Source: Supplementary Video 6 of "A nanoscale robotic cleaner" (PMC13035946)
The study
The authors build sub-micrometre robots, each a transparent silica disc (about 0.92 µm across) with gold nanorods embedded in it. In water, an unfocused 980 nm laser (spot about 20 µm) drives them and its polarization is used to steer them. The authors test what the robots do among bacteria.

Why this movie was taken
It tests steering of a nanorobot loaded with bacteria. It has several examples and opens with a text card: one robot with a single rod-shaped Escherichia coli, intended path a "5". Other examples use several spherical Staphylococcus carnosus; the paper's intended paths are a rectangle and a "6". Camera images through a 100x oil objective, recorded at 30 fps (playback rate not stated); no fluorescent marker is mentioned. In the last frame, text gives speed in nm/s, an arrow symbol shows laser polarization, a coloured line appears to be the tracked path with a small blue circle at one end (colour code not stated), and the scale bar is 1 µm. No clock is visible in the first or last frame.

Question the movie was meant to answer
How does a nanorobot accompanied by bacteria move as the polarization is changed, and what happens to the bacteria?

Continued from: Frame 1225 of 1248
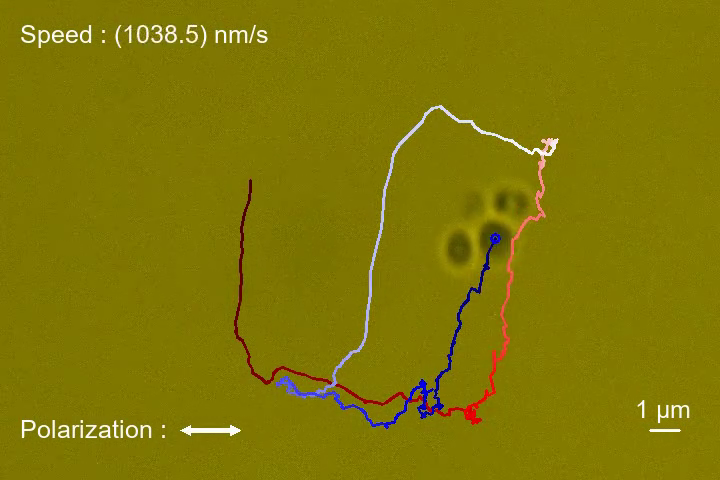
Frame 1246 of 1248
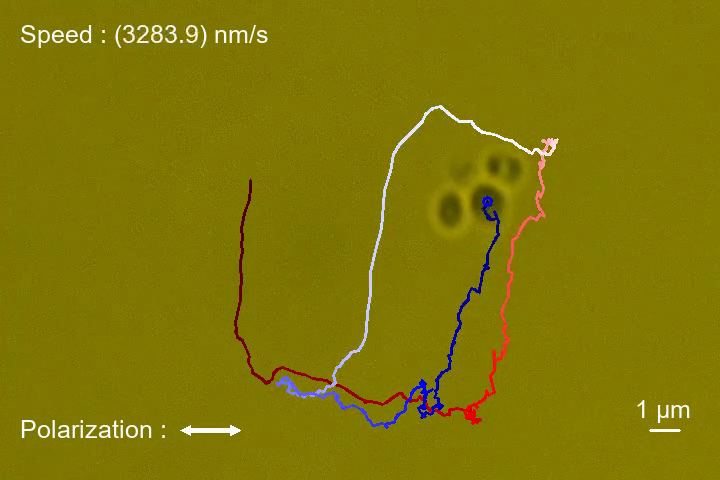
The robot makes a last climb inside the loop of the "6" with its visible load intact: the clear coccus, the captured pair and the faint coccus. It rises about 1.2 µm under unchanged horizontal polarization, at a net pace near 2 µm/s if playback is real time. Midway it stalls and hooks sideways by about 0.3 µm before climbing again; Brownian motion, tilt or uneven drive could each explain that.

The cells keep their order and roughly their spacing. The clear coccus rocks less than 10° counterclockwise and back, no more than thermal jostling could produce, and the others remain ahead. The load has therefore probably settled into a balanced arrangement rather than swinging to the rear, though a rigid contact would look the same over so short a run.

The movie has shown transport and probable pickup, but no deliberate release. Without a viability marker or a laser-off test, cell survival and the holding force stay open.

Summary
The robot takes momentum from the laser, and viscosity stops it and its bacterial cargo as soon as the push ends. Linear polarization sets a line of travel roughly perpendicular to itself. Circular polarization appears at every main corner. Its handedness matches all twelve quarter turns, and clockwise spells accompany one three-quarter turn and two reversals, so it probably spins the robot and so sets the sense of travel. Times assume real-time 30 fps playback, which displayed speeds support: they agree with the track's steps.

At 3-11 s (frames 91-328), one *E. coli* held at its pole follows the robot through the "5" and a reversal, pivoting around the contact.

At 14-23 s (frames 421-700), a robot takes about five cocci, consistent with *S. carnosus*, around most of a rectangle. The path ends about 3 µm short of closing, and defocus hides some cells late on.

At 26-42 s (frames 793-1246), a third robot starts with one clear coccus and a fainter probable one, gains a pair by about 35 s, and draws a rough "6". Net progress is often 2-4 µm/s, with faster runs, a surge near 20 µm/s, and stalls. No release is seen.

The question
The movie answers the movement part clearly but the bacterial part only partly. Loaded robots follow polarization changes: frames 247 and 328 show this with *E. coli*, 463-700 with the rectangle, and 910-1246 with the "6". Steering is loose, with headings up to about 45° off the perpendicular, overruns and stalls.

The bacteria travel with the robot, keep their order and often swing toward its rear, usually later than the robot's own change of heading. Cocci lack flagella, so swimming cannot explain this. Some cells go out of focus, so complete retention is not proven in the rectangle. Survival, deliberate release and the holding force are not shown here. In the paper's Supplementary Video 5, a larger robot's bacterial cluster disperses once the laser is labelled off, so that hold is reversible. Unloaded nanorobots in Supplementary Video 3 make net runs of about 4-8 µm/s at 30 fps, overlapping the faster loaded runs; light intensity was not matched, so this does not measure the cost of cargo.

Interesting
1. The cocci ride about 1.2-1.6 µm from the robot's centre, beyond expected contact, and one moves out to about 1.9 µm and back (frame 1144). The load often hardly turns when circular light changes the robot's heading. This suggests a compliant trap in which the robot turns inside its cargo. The authors report thermophoretic trapping with bacteria kept slightly apart by charge repulsion, and in other work plasmonic heating gathers *E. coli* (PMC8367256). Confidence is fairly high for a loose hold, moderate for its cause. Image in three dimensions and compare gold-free discs held in optical tweezers.

2. A free, two-lobed body, probably a coccus pair, joins the moving robot (frames 910-1048). It is swept ahead before the robot reaches it, whereas an earlier pass at about 2.5 µm did not take it. Fluid pushed by the robot may start the pickup, with trapping only at close range; a brief bulk flow could mimic this. Confidence is fairly high for pickup, low for mechanism. Measure capture probability against passing distance, heading, laser power and cell-surface charge, using inert beads as controls.

3. One-sided loads often trail, but the final load, spread around the front, barely turns (frame 1225). Cargo arrangement may set the drag torque on the load, while light sets the robot's own orientation. Confidence is low to moderate, since robot rotation is invisible. Mark the disc's orientation and test defined bead arrangements.

